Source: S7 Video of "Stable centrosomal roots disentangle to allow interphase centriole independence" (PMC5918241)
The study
The author uses genome editing, live-cell imaging and cell fusion in cultured human cells to study fibres made of the protein rootletin, called roots, which are found at the centrosome. A centrosome consists of two centrioles surrounded by a protein coat, the pericentriolar material (PCM).

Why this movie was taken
It is one of a pair of two-colour movies made to follow roots and PCM together in living interphase cells. The cells are Cal51, a human breast cancer line, with no drug treatment mentioned. Green is rootletin-meGFP, tagged at the endogenous gene, and marks the roots. Red is NEDD1-mRuby3, stably expressed, and marks the PCM; overlap looks yellow. There is a single panel. Each frame is a maximum-intensity projection of a 3D confocal airyscan stack, with 10 min between frames and 50 frames in the file. No clock or scale bar is visible in the two frames checked.

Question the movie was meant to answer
How are the roots arranged relative to the PCM, and what, if anything, happens to their shape, orientation and position over time?

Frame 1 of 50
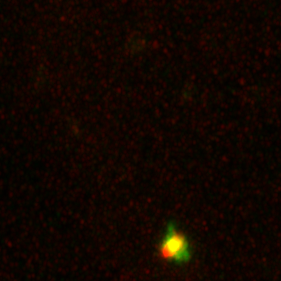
In this interphase Cal51 cell, the centrosome appears compact, with its roots gathered tightly around the PCM. Rootletin is a long coiled-coil protein that bundles into fibres. Other work shows that these fibres anchor at the proximal ends of the centrioles through C-Nap1 and help tether the two centrioles until Nek2 kinase activity releases the link before mitosis [PMC9597181]. NEDD1 sits in the PCM and recruits γ-tubulin [PMC2835750], so it marks where the cell nucleates microtubules. Following both proteins every 10 minutes tests whether the roots form a fixed scaffold or change shape, orientation and position as the centrosome moves.

The roots and PCM now form one cluster. Rootletin overlaps most of the NEDD1 signal but also reaches past it, as a thin tapering projection on one side and a broader lobe on another, as expected if fibres radiate from centriole ends into the cytoplasm. A patch of NEDD1 lies free of obvious rootletin, so the root mass does not evenly wrap the PCM. NEDD1 is already elongated, about one and a half times as long as wide, which fits two centrioles lying close together. Their PCM cannot be told apart here, because the NEDD1 core is clipped at full brightness and the projection stacks depth. The single cluster fits an engaged or linked pair, though one frame cannot show that a tether is holding it.

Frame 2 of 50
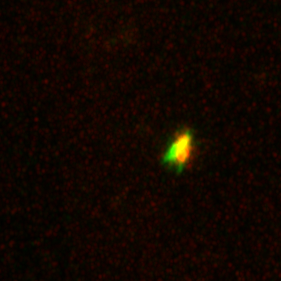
The centrosome has moved about three times its own width within 10 minutes, and the roots and PCM travelled together, so the rootletin fibres behave as part of the centrosome rather than as a scaffold fixed in the cytoplasm. Dynein pulling on microtubules, or pushing by microtubules, could drive such a shift, but movement of the whole cell or stage drift would look similar, as nothing else in view gives a reference.

The roots have also changed arrangement. Most of the PCM-free rootletin now fans out from one flank, with a separate thin fibre beside it, and both point roughly away from the direction of travel. Drag or cytoskeletal attachments might sweep flexible fibres backward. Rotation of the whole centrosome is at least as likely: the NEDD1-marked PCM kept nearly the same elongated shape but its long axis swung by about 40 degrees. That elongation still fits two centrioles side by side, yet no gap separates their PCM, and clipping of the bright core could hide one.

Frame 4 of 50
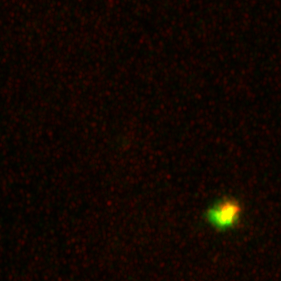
The roots rearrange even when the centrosome is hardly moving, which weakens my earlier idea that drag sweeps them backward. In the first 10 minutes the centrosome stayed almost in place, yet the rootletin fan split into two arms, one reaching sideways and the other along the long axis of the PCM. Over the next 10 minutes the centrosome jumped almost three times its width and the arms gave way to one broad rootletin lobe. That lobe lies mainly beside the path, neither clearly leading nor simply trailing.

The fibres probably pivot or bend at their centriole anchors as microtubule forces shift, or the whole centrosome rotates. The more compact shape could also be arms tilted along the viewing axis, so it need not mean that rootletin was lost. Throughout, the NEDD1-marked PCM stays at one edge of the root mass, so roots and PCM remain attached but lopsided. The stop-and-go travel could come from uneven pulling, though cell movement or stage drift remains possible.

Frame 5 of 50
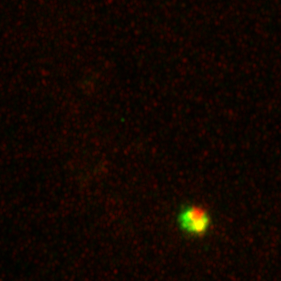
The roots travel with the PCM again and also separate around it, so their arrangement changes while they stay attached. The centrosome has moved about one width, toward the side where the rootletin lobe already lay. Most PCM-free rootletin now leads, which argues further against passive trailing by drag.

The single rootletin lobe has resolved into two dense masses a little under half a centrosome width apart. One lies mainly outside the PCM on the leading flank, with shorter patches beside it, and the other covers one end of the NEDD1 signal; a bridge of rootletin still joins them. The opposite end of NEDD1 is largely free of rootletin. The two masses may be root sets on two centrioles, or one set seen at different angles, and NEDD1 shows no gap that would decide between them.

The PCM's long axis has also swung, so the whole centrosome probably rotated, exposing fibres that were stacked in depth. Fibres spreading at their anchors could contribute; a projection cannot separate the two.

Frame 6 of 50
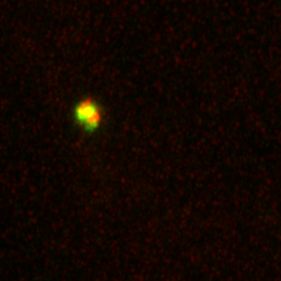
The centrosome makes its largest move so far, about five of its own widths in 10 minutes, and the roots and PCM still travel together. Strong attachment of the roots to the centrioles probably explains this. Averaged over the interval, such a step should be well within dynein's known speed, but the path is unseen and movement of the cell or stage could account for much of it.

The roots have rearranged again. The two rootletin masses have given way to one compact mass over about half of the brightest NEDD1, with a fringe still on the leading side and a short lobe behind. Root direction therefore shows no fixed relation to travel, and the leading position I noted before was not a lasting feature.

NEDD1 with less rootletin now lies on two sides of this mass, and the NEDD1 outline is slightly waisted, perhaps PCM of two centrioles flanking shared roots. Rotation of the centrosome could give the same projected pattern. No gap separates the PCM, although its clipped core would hide a shallow one.

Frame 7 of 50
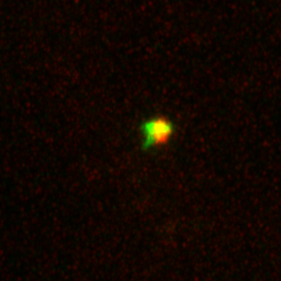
The roots have opened out again while staying attached to the PCM, as the centrosome moved about two and a half of its own widths. Most PCM-free rootletin now lies on the trailing flank, as a broad patch and a tapered fibre angled backward and sideways; a small patch remains at the leading edge. Drag could favour this layout, but the roots led in earlier steps, so variable orientation still fits better. The reappearance of a distinct fibre within 10 minutes also suggests that the compact mass in the last frame hid fibres by overlap or tilt, rather than having lost them.

NEDD1 is more compact, with its rootletin-poor part now mainly at one end. The two-sided flanking I described was therefore transient and is weak evidence for two centrioles sharing roots. Centrosome rotation probably explains much of this, perhaps with fibres pivoting at their anchors. The PCM still shows no clear split, consistent with centrioles remaining close together.

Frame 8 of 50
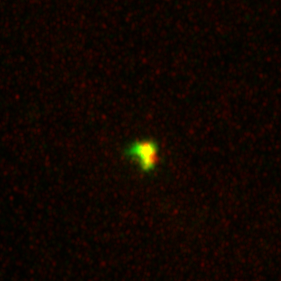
The centrosome has turned sharply, through rather more than a right angle, and moved about one of its own widths, with the roots and PCM still together. The flank rich in PCM-free rootletin, which trailed before, now lies beside and partly ahead of the path. The roots kept to that side while the direction of travel changed, so drag is an even weaker explanation for the layout in the last frame.

The broad rootletin patch now extends into a tapered projection. The separate fibre beside it is no longer distinct; instead, a blunt lobe containing both rootletin and NEDD1 reaches along the PCM's long axis. That fibre may have swung in over the PCM, while the rootletin-poor NEDD1 shifted from one end to the opposite flank. The broad patch barely turned, so rotation in the viewing plane alone does not account for the change: tilt in depth, or fibres pivoting separately at their anchors, probably contributes.

The PCM is elongated again but shows no gap, so this is not evidence that the centrioles have separated.

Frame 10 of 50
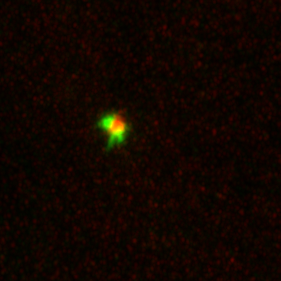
The roots have spread into two distinct groups while staying attached to the PCM, which suggests several fibres can be arranged separately at one centrosome. The centrosome first moved about one width, keeping its rootletin-rich flank while the PCM-associated lobe shortened to a rootletin tip. It then reversed and travelled about two and a half widths as the arrangement opened. One rootletin group is a compact lobe on the leading flank. The other is a second dense spot over the far end of the PCM, not quite half a centrosome width away, from which two thin, diverging fibres point sideways and partly backward. Travel direction again does not explain the layout.

The two fibres emerge on the side where the blunt lobe lay, so that lobe probably contained fibres hidden by overlap with NEDD1. The compact lobe may be fibres seen nearly end-on, and the two groups may be anchored at different centrioles, though neither is resolved. NEDD1 is now more free of rootletin and still undivided. Tilt of the whole centrosome, fibres pivoting at their anchors, or both could produce this more open view.

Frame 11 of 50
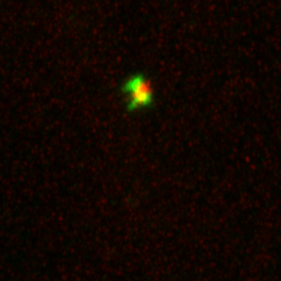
The roots keep their two-group layout for the first time across a sizeable move, which suggests the groups have stable attachments at the centrosome even though individual fibres shift. The roots and PCM travelled together by about one and a half of their own widths, turning from the last heading. The compact rootletin lobe now lies beside and partly ahead of the path, and the remaining distinct fibre trails.

The lobe, that fibre and the rootletin-poor end of NEDD1 all swung in the same sense, so modest rotation of the whole centrosome probably explains part of the change. The lobe seems to have turned more than the fibre and broadened into two blunt points, which suggests tilt in depth or some independent pivoting as well.

The second thin fibre is now a short fringe, while rootletin overlaps the adjoining end of NEDD1 more strongly. It has probably swung over the PCM in projection rather than disassembled. NEDD1 has unequal root coverage at its two ends again, perhaps reflecting two centrioles, but still no gap.

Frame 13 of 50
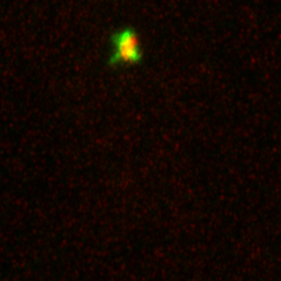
The roots keep the same broad layout for another 20 minutes of travel, strengthening the idea that the root groups have lasting attachments at the centrosome. The centrosome moved by slightly under one width, then turned and moved slightly over one width, carrying roots and PCM together. Throughout, the rootletin lobe stayed at the leading end, the distinct fibre pointed partly backward, and rootletin-poor NEDD1 stayed on the same flank.

Within that layout, the distinct fibre swung toward the PCM's long axis, then back outward, where it now looks longer. The rootletin-poor NEDD1 barely turned by comparison, so the fibre probably pivots or bends at its anchor, although tilt could contribute. The lobe rounded up, then resolved into a bright tip and a fainter patch, probably as overlapping fibres separated in projection.

The short fringe beside the PCM is now a clear rootletin tip, consistent with the second fibre having been hidden, though its identity is uncertain. NEDD1 is longer but still undivided.

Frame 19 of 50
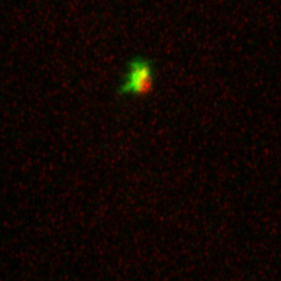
The centrosome wanders rather than travelling steadily: over an hour it took a small step, then five of roughly one width each, with repeated reversals, and finished only about one width from its start. Shifting microtubule pulling and pushing could produce this, though jitter of the cell or stage would look the same. Roots and PCM stayed together throughout.

The distinct root fibre swung sideways, was lost from view for two time points while the rootletin became rounded and then elongated, and came back within 10 minutes pointing much as before. That favours tilting or folding over a lasting anchor more than disassembly and regrowth, though it may not be the same fibre.

The second rootletin tip has gone, and rootletin-poor NEDD1 now lies near its place, having shifted along its flank from the end near the root lobe to the opposite end. Because the fibre's direction hardly changed, in-plane rotation alone cannot explain this. NEDD1 is therefore a poorer reference for fibre pivoting than I assumed in the last note. The PCM remains undivided.

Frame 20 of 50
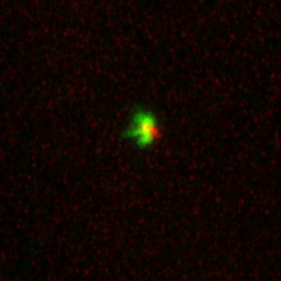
The roots keep their broad layout through another sizeable move, but the angle between root fibre and PCM opens, so the centrosome did not simply turn as a rigid body in the viewing plane. Roots and PCM travelled together by a little under two of their own widths, faster than the steps of the previous hour, though cell or stage movement could contribute. The distinct fibre still projects from the same flank, now almost perpendicular to the path, and the broad rootletin lobe trails.

The fibre and the NEDD1 long axis swung in opposite senses. Tilt in depth could do this, as could fibres pivoting at their anchors while the centrioles shift relative to each other. A blunt rootletin lobe now stands clear at the leading end, between the fibre and rootletin-poor NEDD1. It probably comes from rootletin that lay against the PCM, uncovered as NEDD1 swung sideways, rather than from new assembly within 10 minutes. The rootletin-poor NEDD1 juts out more, yet remains joined to the overlapped part, so centriole separation is not shown.

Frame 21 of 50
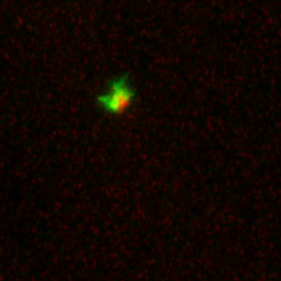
The centrosome has largely reversed course and moved a little over one of its own widths, and this time much of the root change fits modest rotation of the whole structure. The broad rootletin lobe, the side fibre, the blunt lobe and the rootletin-poor NEDD1 all kept their order around the centrosome and swung in the same sense, unlike the opposed swings of the last interval. The lobe that trailed now leads, so the layout again follows attachment at the centrosome rather than travel.

Rotation does not explain everything. The broad lobe has narrowed into a tapered projection, and a short rootletin tip has appeared on the flank above NEDD1. Fibres bundled in the lobe probably separated in projection, by tilt or by splaying from their anchors. NEDD1 now juts out less and lies closer against the blunt lobe. Its earlier protrusion was therefore transient, which further weakens any reading of it as centriole separation.

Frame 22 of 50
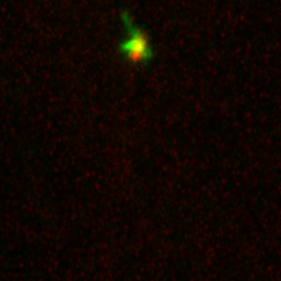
The centrosome has put one root in clear view, a thin rootletin fibre reaching about one centrosome width beyond the main mass, while roots and PCM moved together by a little under two widths. The fibre points roughly ahead along the path, so passive trailing cannot explain its direction. A root this long was probably tilted in depth or folded against the others before. Growth or unbending within 10 minutes is possible, but projected length alone cannot show it.

The rootletin-poor NEDD1 swung from the flank to the rear, and the blunt lobe, side fibre and short tip could all have turned in the same sense. On that reading the long fibre is the old side fibre and the broad leading lobe is now hidden over the PCM. Alternatively, the leading projection lengthened while the side fibre and blunt lobe merged into the present side wedge. Fibre identity is therefore uncertain. Rootletin overlaps the brightest NEDD1 more strongly, and the PCM still shows no clear gap.

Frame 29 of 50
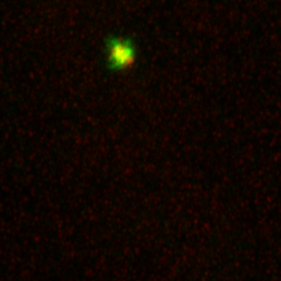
The clearest event in these 70 minutes is that a root appears to bend along its length. The centrosome first moved between one and two widths, roughly opposite to the long rootletin fibre, which then trailed. Over the next 10 minutes the centrosome barely moved, yet the fibre became a hook with its far end folded sideways. Tilting a straight fibre cannot produce that shape, so roots are probably flexible, as well as able to pivot at their anchors, though two overlapping fibres could mimic a hook. Other work describes rootletin and CEP68 fibres as a flexible, interwoven network [PMC9597181]. Cytoskeletal forces on the fibre may bend it, but drag is unlikely with so little travel.

The hook then gave way to a shorter, broader arm, later to two blunt projections, and finally to short tips around much of the PCM. Total rootletin signal stayed nearly constant, so folding or tilt in depth explains the shortening better than rootletin loss.

Rootletin-poor NEDD1 mostly lay opposite the main projections and is now a small patch at one edge. The PCM showed two NEDD1-rich areas at several of these time points, about 0.4 of a centrosome width apart at the clearest two, perhaps from two centrioles, but they stayed joined and merged again between and afterwards. Roots and PCM remained together through another faster move.

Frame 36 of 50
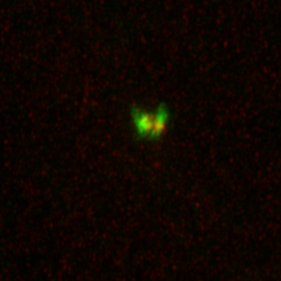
The roots have resolved into two groups, the best evidence so far that two centrioles each carry a set of fibres. Within 10 minutes of the compact view, two arms reappeared on one side of the PCM while the centrosome moved about half its width. With total rootletin signal nearly unchanged, that favours fibres that had been hidden by tilt or folding.

The two-sided layout largely persisted through reversing steps of up to about one and a half widths, with a net shift of roughly two and a half. One arm briefly showed a thin extension, then became a rod reaching past the PCM in both directions, so individual fibres still pivot, bend or tilt. In other cells, roots from the two centrioles can touch or move independently [PMC9595518].

By the last three time points the densest parts of the groups lay about 0.5 to 0.6 of a centrosome width apart. In the last two of these, rootletin between them fell to little more than half. NEDD1-only signal first mostly lay opposite the arms, then largely between the groups. NEDD1 still bridges them and shows only a shallow, noisy dip, so whether each group has its own PCM is not settled. The centrioles may have shifted slightly apart or simply turned more side-on; loss of their link is not shown.

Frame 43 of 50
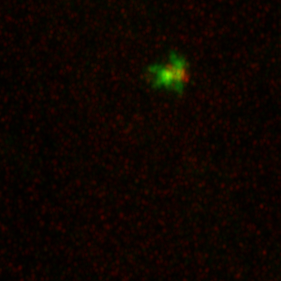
The two root groups persist but change angle, so their attachments seem to last while the fibres stay mobile. After a step of about four-fifths of a width, the centrosome held nearly still for 10 minutes, yet the two roughly parallel arms opened to almost a right angle and a third rootletin projection appeared on the far side. Such a change without travel argues against drag; fibres probably pivoted at their anchors, although tilt in depth could contribute.

For most of the next 50 minutes, rootletin kept one broad lobe along the PCM's long axis and a crosswise set of fibres at the other end, as expected if each centriole holds its own roots. This survived two moves of nearly one and a half widths. By the end both groups had splayed into several short tips, probably fibres separating in projection.

The rootletin-poor zone between the groups filled in, partly reopened and filled in again, while NEDD1 stayed continuous, which weakens my suggestion that the centrioles were shifting apart. NEDD1-only signal now lies mainly beyond the crosswise fibres. Roots and PCM moved together throughout, reversing direction and ending almost two widths away.

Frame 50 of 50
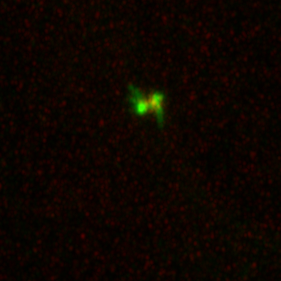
The two root groups hold for the last 70 minutes, strengthening the case for lasting anchors at two centrioles. Their densest parts stayed about half to two-thirds of a centrosome width apart at every time point, so the pair shows no progressive separation. The splayed tips of the last note soon resolved into one fibre projecting outward from each group, on opposite sides of a NEDD1-rich middle. Smaller steps, none above about nine-tenths of a width, may have helped keep this view.

The fibres still pivoted or tilted. One swung away from the line joining the groups, while the other swung outward and partly back. The first group's base condensed into a bright, round rootletin spot, perhaps fibres now seen end-on.

NEDD1-only signal beyond the crosswise fibres became hard to see, and NEDD1 now lies mainly between the groups and over one of them. The whole NEDD1 signal has been dimming steadily since the first frame, as expected from bleaching, so this need not mean that PCM was lost or moved. Which group owns which part of the PCM is uncertain.

Across about eight hours, this centrosome's roots stayed with continuous PCM while their shape, orientation and position changed repeatedly: durable attachment with mobile fibres. The movie alone cannot identify the forces.

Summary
The roots are rootletin fibres that stay attached to the centrosome while remaining mobile. Other work anchors them at the proximal ends of the centrioles, where they help hold the pair together [PMC9597181]; NEDD1 marks the surrounding PCM, which recruits microtubule nucleators. At 0 min the roots formed a compact, lopsided cluster over the PCM. During the first 90 min the centrosome made its largest steps, up to about five of its own widths in 10 min, carrying roots and PCM together. It later wandered in smaller, often reversing steps: the average fell from over two widths per 10 min in the first 70 min to about 0.6 in the last 70. Fibres repeatedly spread, disappeared from view and reappeared: separate tips at 120 min, one long projection at 210 min, and a hooked fibre at 230 min. Two dense root groups were already visible at 40 min and again from 90 to 130 min. From about 330 min they were present in most frames, roughly half to two-thirds of a width apart, and by 490 min they flanked a NEDD1-containing middle, each with an outward fibre. Rootletin signal fell by only about a quarter over eight hours, so rearrangement explains the changes better than loss of fibres. Pivoting, bending and tilt probably all contributed. Microtubule forces could drive the movement, but cell or stage motion cannot be excluded.

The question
The movie answers this partly. It clearly shows that the roots overlap the PCM, extend beyond it unevenly and stay with it for about eight hours while their projected shape, orientation and position change. Frames 1, 6, 13, 22 and 50 show compact, multi-tipped, long-fibre and two-group layouts. Root direction has no fixed relation to travel: over the 38 steps longer than half a width, the angle between the two was close to random. Frames 23–24, with the hook, best support true bending. Most other changes could include rotation or tilt, because depth is lost in the projection. NEDD1 never splits here, unlike the companion movie of the same markers, where the two PCM foci and their roots separate and come back together. A shallow early split could be hidden, because the NEDD1 core is clipped for roughly the first two hours. A small offset between the two channels may also exaggerate thin NEDD1-only rims. Without a cell reference, movement of the centrosome within the cytoplasm is not established. Centriole anchoring is not resolved, and this is one centrosome.

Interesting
1. A root folded into a hook while the centrosome barely moved. Roots may be flexible and bent by cytoskeletal forces. Confidence is moderate, since two overlapping fibres could mimic a hook seen at one time point. Faster 3D imaging with labelled microtubules, with and without nocodazole or dynein inhibition, would test this.

2. Rootletin resolved into two lasting groups with unequal shapes, including a bright round spot at 490 min. The mother and daughter centrioles may carry different root sets, or the spot may be fibres seen end-on. Confidence is low to moderate. Adding centrin and a mother-centriole marker such as CEP164, with 3D super-resolution, would assign each group.

3. The centrosome's steps shrank about fourfold while the root groups became easier to see. Settling of the cell, weaker microtubule pulling or a steadier stage could explain the slowing, and a steadier view may reveal the groups. Confidence is low. NEDD1 also fell by about two-thirds, but steadily from the start and at nearly the same rate as in the companion movie, so bleaching is the likelier cause than PCM loss. Nuclear and substrate references with EB3 imaging would test the slowing, and bleaching controls with γ-tubulin staining would test the PCM.

